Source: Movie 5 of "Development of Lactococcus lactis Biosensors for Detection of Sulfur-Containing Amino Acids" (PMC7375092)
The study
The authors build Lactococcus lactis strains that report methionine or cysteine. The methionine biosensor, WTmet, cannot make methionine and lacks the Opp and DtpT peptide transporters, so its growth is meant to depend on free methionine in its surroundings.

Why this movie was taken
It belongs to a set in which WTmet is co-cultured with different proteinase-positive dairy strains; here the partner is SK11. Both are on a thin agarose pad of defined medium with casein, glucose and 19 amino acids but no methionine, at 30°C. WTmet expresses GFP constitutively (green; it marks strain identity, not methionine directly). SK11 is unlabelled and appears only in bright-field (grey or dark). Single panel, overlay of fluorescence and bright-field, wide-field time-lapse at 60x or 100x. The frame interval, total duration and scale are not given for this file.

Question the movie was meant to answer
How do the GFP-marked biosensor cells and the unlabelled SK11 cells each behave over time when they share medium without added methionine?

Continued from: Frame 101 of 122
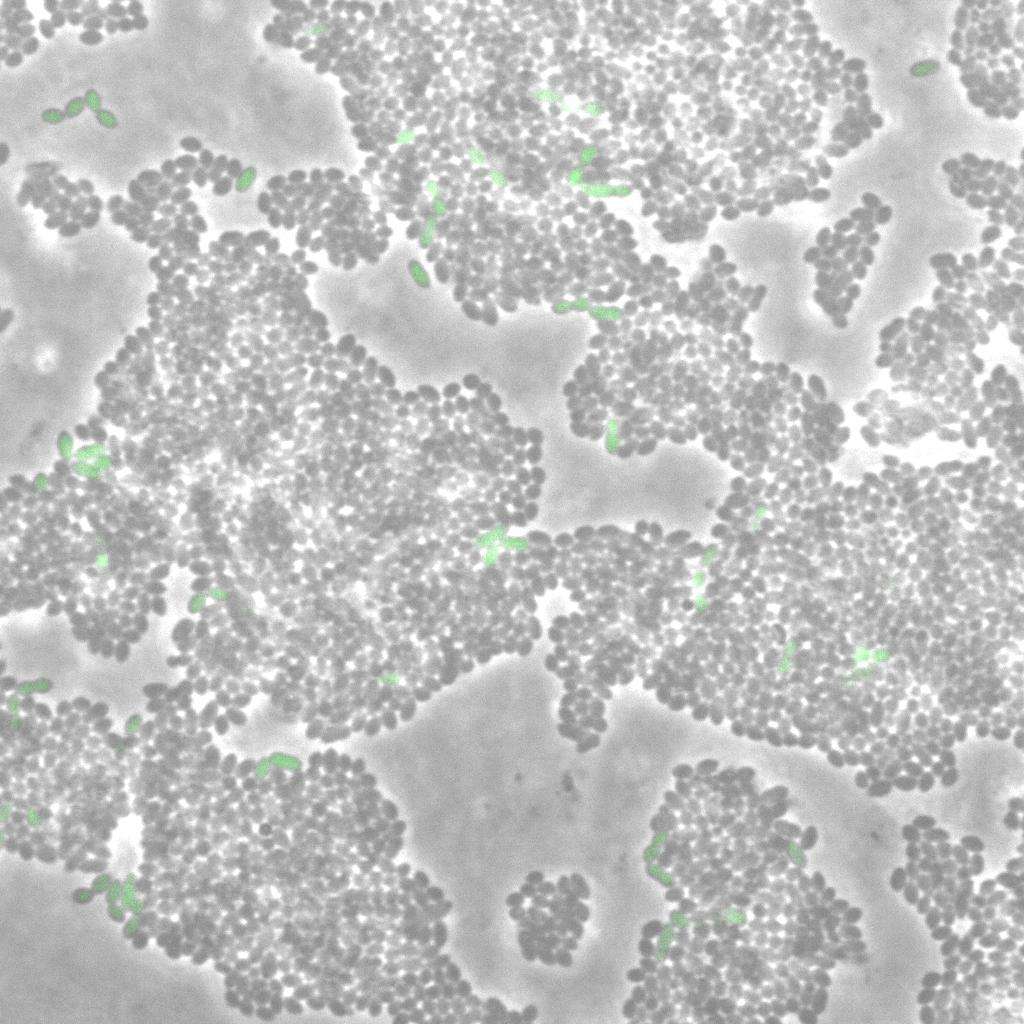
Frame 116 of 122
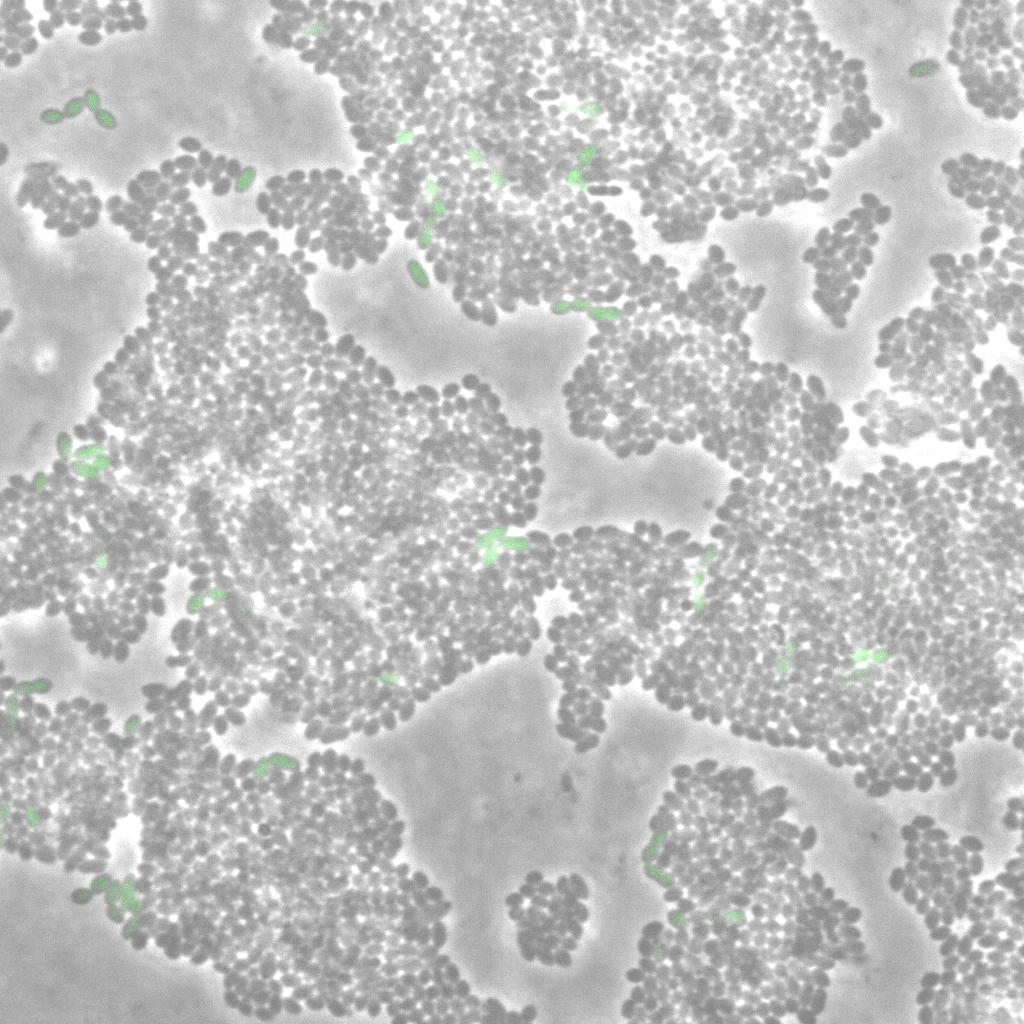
Arrest is now giving way to failure of individual WTmet cells. A rod-shaped WTmet cell in the upper SK11 sheet loses all its GFP between one frame and the next, while touching WTmet cells keep theirs, and its body at once becomes narrower, darker and sharper. Another in the same sheet does the same several frames later. One at the edge of the central sheet loses its signal late, leaving a bright gap at one end and dark material at the other; two fainter cells also go dark. Such abrupt, cell-by-cell loss does not fit gradual bleaching. Most likely the membrane fails and GFP leaks out while the cell contents shrink and condense, perhaps after starvation and acid have weakened the envelope. Alternatively, collapsing pH control could let acid quench GFP inside a still-whole cell, though that alone would not explain the narrowing.

Most other WTmet cells keep their GFP, including the open-agarose chain. The losses occur within or beside SK11, but most WTmet cells lie there, so contact may not be the cause. SK11 remains arrested without spreading lysis.

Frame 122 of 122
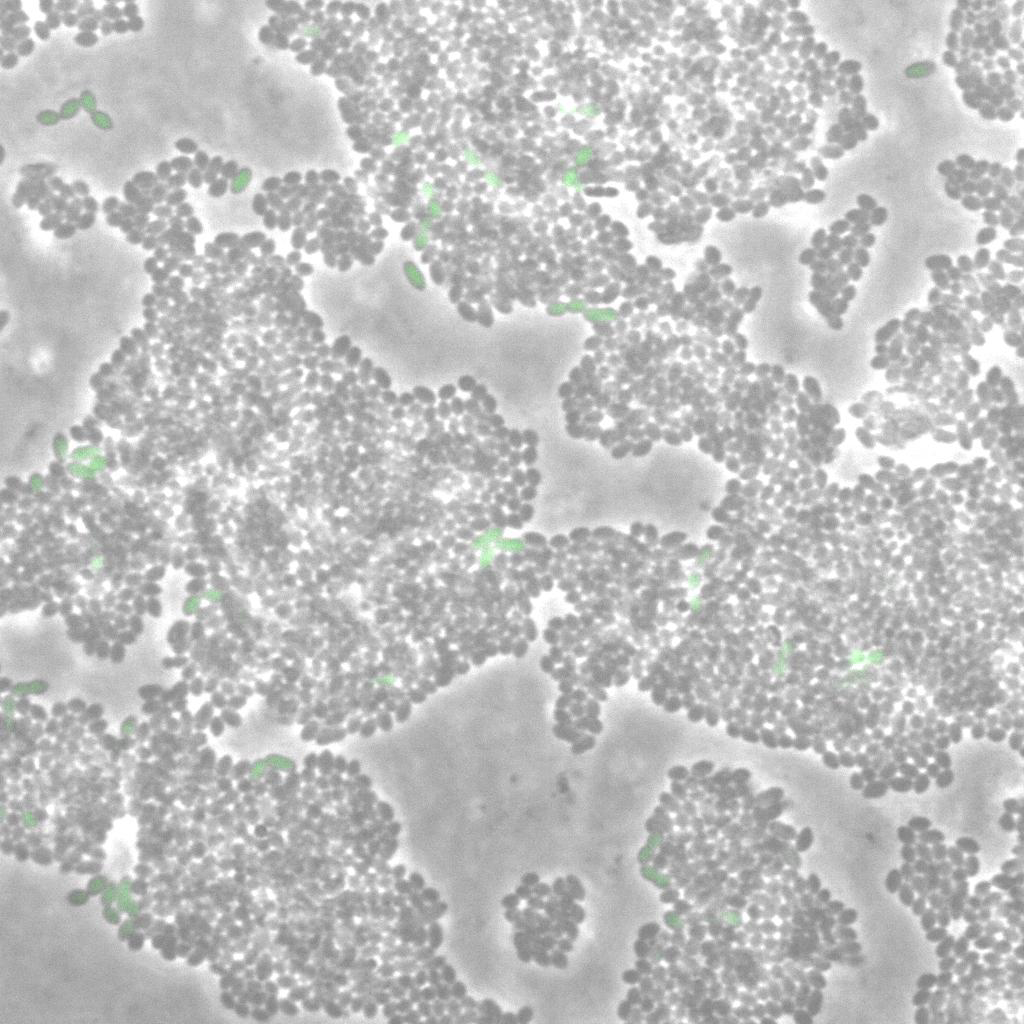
Both strains end the movie in arrest. Over these last few frames no cell visibly divides or elongates, and the isolated and wedge-shaped SK11 clusters keep their packing. No further WTmet cell clearly loses GFP, including the open-agarose chain, so the recent losses look like scattered failures of single cells rather than a wave spreading from neighbour to neighbour.

The two narrow WTmet bodies in the upper SK11 sheet stay dark and in place. Complete lysis usually leaves a pale ghost, so these cells probably keep dense contents. That makes membrane leakage with a shrunken cytoplasm, or acid quenching of GFP, likelier than bursting.

Overall, SK11 grew for two to three generations, more in its smallest groups, and then stopped, while WTmet managed slight elongation and final divisions, even in contact with SK11. SK11 therefore gave no visible methionine rescue here. In the same study's movies with WW4 or a codY mutant as partner, WTmet on the same kind of pad forms sizeable microcolonies, so the biosensor can grow in this setup. That points to the partner, but a parallel SK11 pad with added methionine would still be needed to show that methionine was what WTmet lacked.

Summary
SK11 should feed itself by cutting casein with its cell-wall protease and importing the peptides, whereas WTmet, marked by GFP, needs free methionine. The movie shows growth but not methionine itself. Times are frame numbers because the interval is unknown.

From frames 5 to 35, SK11 went through at least two doublings, and more than three in some small groups, as scattered pairs and chains became broad sheets, probably stacked in places. WTmet lengthened slightly and completed only a few divisions, such as those that left a four-cell chain on open agarose; a lone rod stopped lengthening near frame 24, while SK11 was still expanding. From about frame 32 the pad brightened, and SK11 slowed by frames 35 to 37 and had essentially stopped by the mid-40s. Small clusters beside open agarose stopped too, so crowding alone is unlikely; acid is the likeliest cause, with glucose or amino acid shortage as alternatives. Both strains then stayed arrested. WTmet's GFP fell quickly as the pad brightened and slowly afterwards. One WTmet cell vanished at frame 64. Between frames 106 and 116 about five lost GFP abruptly, two leaving dark, narrow bodies. SK11 showed no spreading lysis.

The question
The movie answers this partly. It shows clearly how each strain behaves: SK11 multiplies strongly and then stops, while WTmet grows slightly, barely divides and founds no microcolonies, even when touching SK11 (frames 20, 35 and 67). SK11 therefore gave no visible rescue. WTmet's growth fades before SK11 stops, so the later arrest of SK11 does not explain it.

In the same study's movies, WTmet founds microcolonies beside WW4 and beside a codY mutant, but hardly grows beside the wild-type PrtP-positive strain. The biosensor can thus grow on this kind of pad, and the partner seems to matter. It remains open whether SK11 released too little methionine, consumed it itself, or limited WTmet in another way. WTmet alone, with and without added methionine, and an SK11 co-culture with added methionine are needed.

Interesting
1. SK11 stops in small clusters and large sheets alike as the whole pad brightens (frames 32 to 45). This could mean that lactic acid clumped the casein and halted growth: the study's casein-free pads and its sparsely grown casein pad did not brighten during growth, whereas two densely grown casein pads did. I am confident of the timing and moderately confident of the cause, since a lighting change is not excluded. A pH reporter, buffered pads or extra glucose would test it.

2. Single WTmet cells lose GFP from one frame to the next while neighbours keep theirs (frames 106 to 116), and two shrink to dark bodies. This could be membrane leakage with retained contents, or acid quenching. I am sure of the loss, unsure of its mechanism. Propidium iodide and an acid-resistant fluorescent protein would help, as would an autolysin (AcmA) mutant.

3. SK11 cells at sheet margins look larger and darker than interior cells (frames 35 to 122). This could reflect better nutrient access, but tilting, stacking or phase-contrast shading could produce it, so my confidence is low. Membrane staining with confocal sections would measure true cell size, and a growth reporter would test activity.

